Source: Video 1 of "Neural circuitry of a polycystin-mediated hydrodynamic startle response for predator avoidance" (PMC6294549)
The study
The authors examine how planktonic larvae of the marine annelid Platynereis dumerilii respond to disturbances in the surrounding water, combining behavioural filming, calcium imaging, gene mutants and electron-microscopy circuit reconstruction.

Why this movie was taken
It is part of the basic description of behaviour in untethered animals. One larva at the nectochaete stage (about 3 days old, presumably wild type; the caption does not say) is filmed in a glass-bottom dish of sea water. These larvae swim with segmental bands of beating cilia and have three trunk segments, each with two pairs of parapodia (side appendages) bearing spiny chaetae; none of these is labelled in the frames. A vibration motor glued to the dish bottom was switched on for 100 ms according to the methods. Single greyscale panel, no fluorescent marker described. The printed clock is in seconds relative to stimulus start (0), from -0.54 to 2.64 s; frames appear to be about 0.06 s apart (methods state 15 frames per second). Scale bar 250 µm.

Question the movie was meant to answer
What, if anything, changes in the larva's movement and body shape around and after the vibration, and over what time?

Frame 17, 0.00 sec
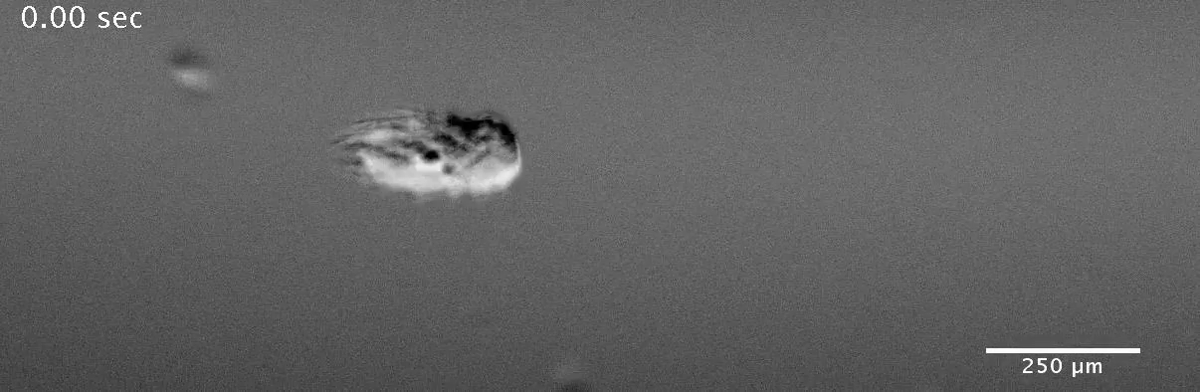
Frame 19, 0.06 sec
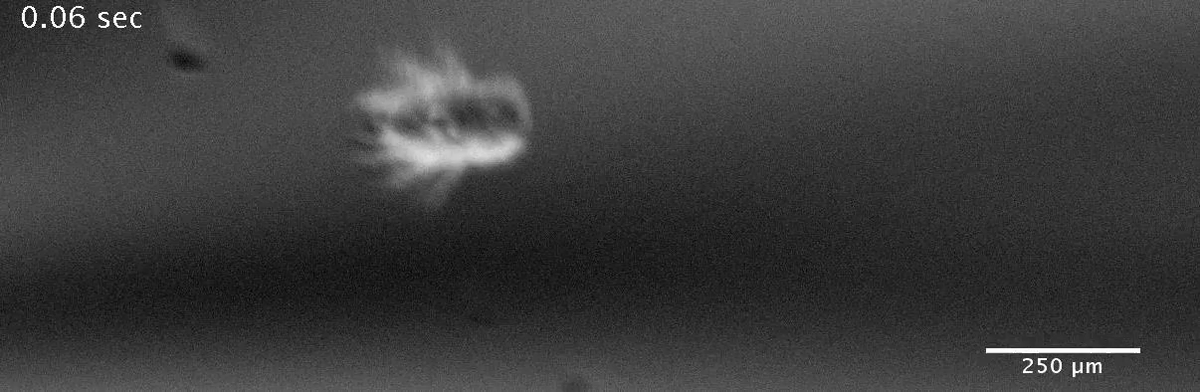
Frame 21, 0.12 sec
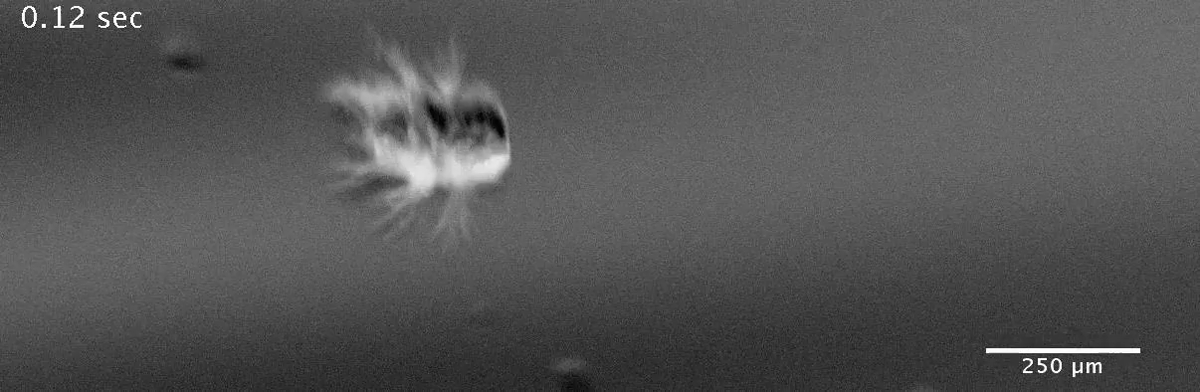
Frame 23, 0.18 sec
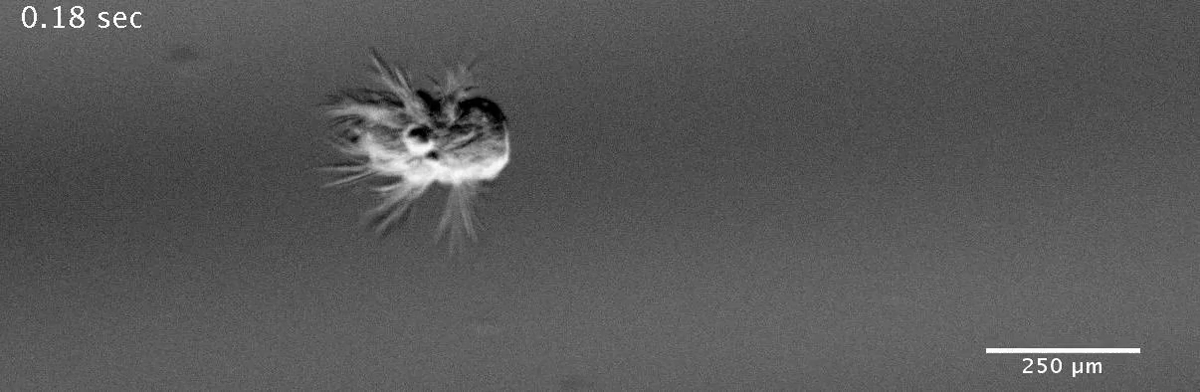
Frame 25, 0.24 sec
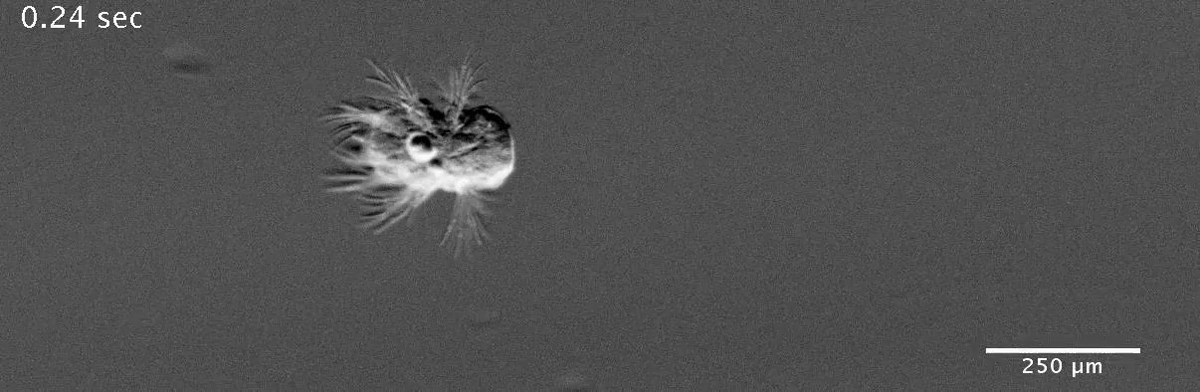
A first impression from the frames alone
A 100 ms vibration stops headway and erects the parapodia on both flanks together, and the posture far outlasts the pulse. Frames: cruising at about 0.95 mm/s falls to a near standstill between 0.00 and 0.12 s. Over the same interval chaetal span rises from about 140 to 340 µm, on both flanks and in several segments. The posture is held to about 0.36 s, well after the nominal pulse. Knowledge: viscous drag stops a body this small almost at once, so loss of headway reports loss of effective thrust. Inference: a fast sensory input probably reaches both ciliary bands and parapodial muscles, giving a defensive startle rather than a flight response. The fans also add drag, so this film alone does not prove ciliary arrest.

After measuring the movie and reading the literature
Shaken worm larva stops and raises its bristles
When its dish is shaken for a tenth of a second, one swimming worm larva stops almost at once and fans its bristles out on both sides, and it swims again about a second later; this startle response is already the headline result of the source paper.

Limits first: this is one larva and one stimulus, its cilia are not resolved, and no dead or anaesthetised control is among the opened movies.

The observation is real. The larva cruised at about 0.95 mm/s with chaetae folded. By 0.18 s headway was near zero and stayed so until about 1.0 s. Its width including chaetae rose from about 170 µm to 294 µm at 0.12 s and 339 µm at 0.60 s, then fell to 154 µm at 2.64 s, with fans on both flanks. The dish moves in frames 17-25, so onset order and exact left-right timing cannot be read, but standstill and splay outlast that motion. The posture lasts much longer than the first reader's 0.36 s.

Could fan drag explain the stop? Span fell from 339 to 276 µm by 1.02 s with almost no gain in speed, then speed more than doubled at a constant 271-281 µm. In projection, that argues for thrust lost and regained. Ciliary closure remains an inference for this animal. It is supported by Video 2, where bead flow stops in the clip without elevation, though streak loss during shaking also occurs in a mutant and is not proof alone. Speed in this film stays below baseline while splayed, so some drag is likely.

Passive splaying is unlikely: a shaken PKD1-1 mutant raises no chaetae, the Video 9 PKD2-1 mutant shows none before capture, and Fig 4G-H reports none in 10 and 11 mutants. The response repeats in 2 of 2 wild-type behaviour movies; after the copepod attack the Video 9 larva slows from 4-5 to about 1 px/frame with bristles out.

All this is the source paper's headline result. The text describes it citing this movie, Fig 1B-C are its frames, and Fig 1 supplement 1A-B plots 21 free larvae. The proposed sensory cells and defensive role are the paper's own conclusions (Fig 9).

What is left is recovery order: here swimming returns about 1.5 s before folding is complete. One tethered larva agrees in direction, the strong-stimulus clip ends too early, and Video 9 does not clearly support it, since full speed returns only as the bristles fold. Fig 9D already draws larvae swimming with parapodia raised. I did not find the order stated in the passages read, but it is a small, thinly supported detail, so the finding scores low.

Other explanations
(a) Passive splay from shaking, about 1%. For: onset coincides with dish motion. Against: span keeps growing to 0.60 s; mutants do not splay.
(b) Fan drag stops a larva whose cilia still beat, about 3%. For: speed stays below baseline while splayed (0.6-0.8 against 0.95 mm/s), and in Video 9 speed returns roughly as the bristles fold. Against: span fell from 339 to 276 µm between 0.60 and 1.02 s with almost no gain in speed, then speed rose at constant span; flow stops without elevation.
(c) Imaging or timing artefact, below 1%: duplicates and dish jitter are real but the effect outlasts them.
Caution: in the Video 8 mutant streak coherence also falls during vibration (0.51 to about 0.17), so streak loss during shaking does not by itself prove arrest. The weak-stimulus wild-type clip, with round, still beads at 107-160 ms, is the cleaner case.

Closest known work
PMC6294549 (source, opened): same movie, same claim, plus population data and mechanism. Left over: recovery order, not stated in the passages read.
PMC5531833 (opened in passages): spontaneous whole-body ciliary arrests in Platynereis and their ciliomotor neurons; same effector, no vibration.
PMC7017327 (opened in passages): review listing ciliary arrest in startle responses to mechanical stimuli, citing the source.
PMC9876572 (opened in passages): tracks aciculae through partial and complete startle responses; muscle side.

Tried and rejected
First segmentation locked onto background bands at frame 19; replaced. Thresholded area in Video 9 missed the visible splay (210-225 px against 216-241), so splay there is judged by eye in enlarged crops. Bead-streak coherence is confounded by vibration, as the mutant shows. Left-right timing not attempted: 0.06 s frames and a moving dish. I earlier counted the Video 9 mutant as unjudgeable; it shows no splay up to capture, which is weak evidence only.

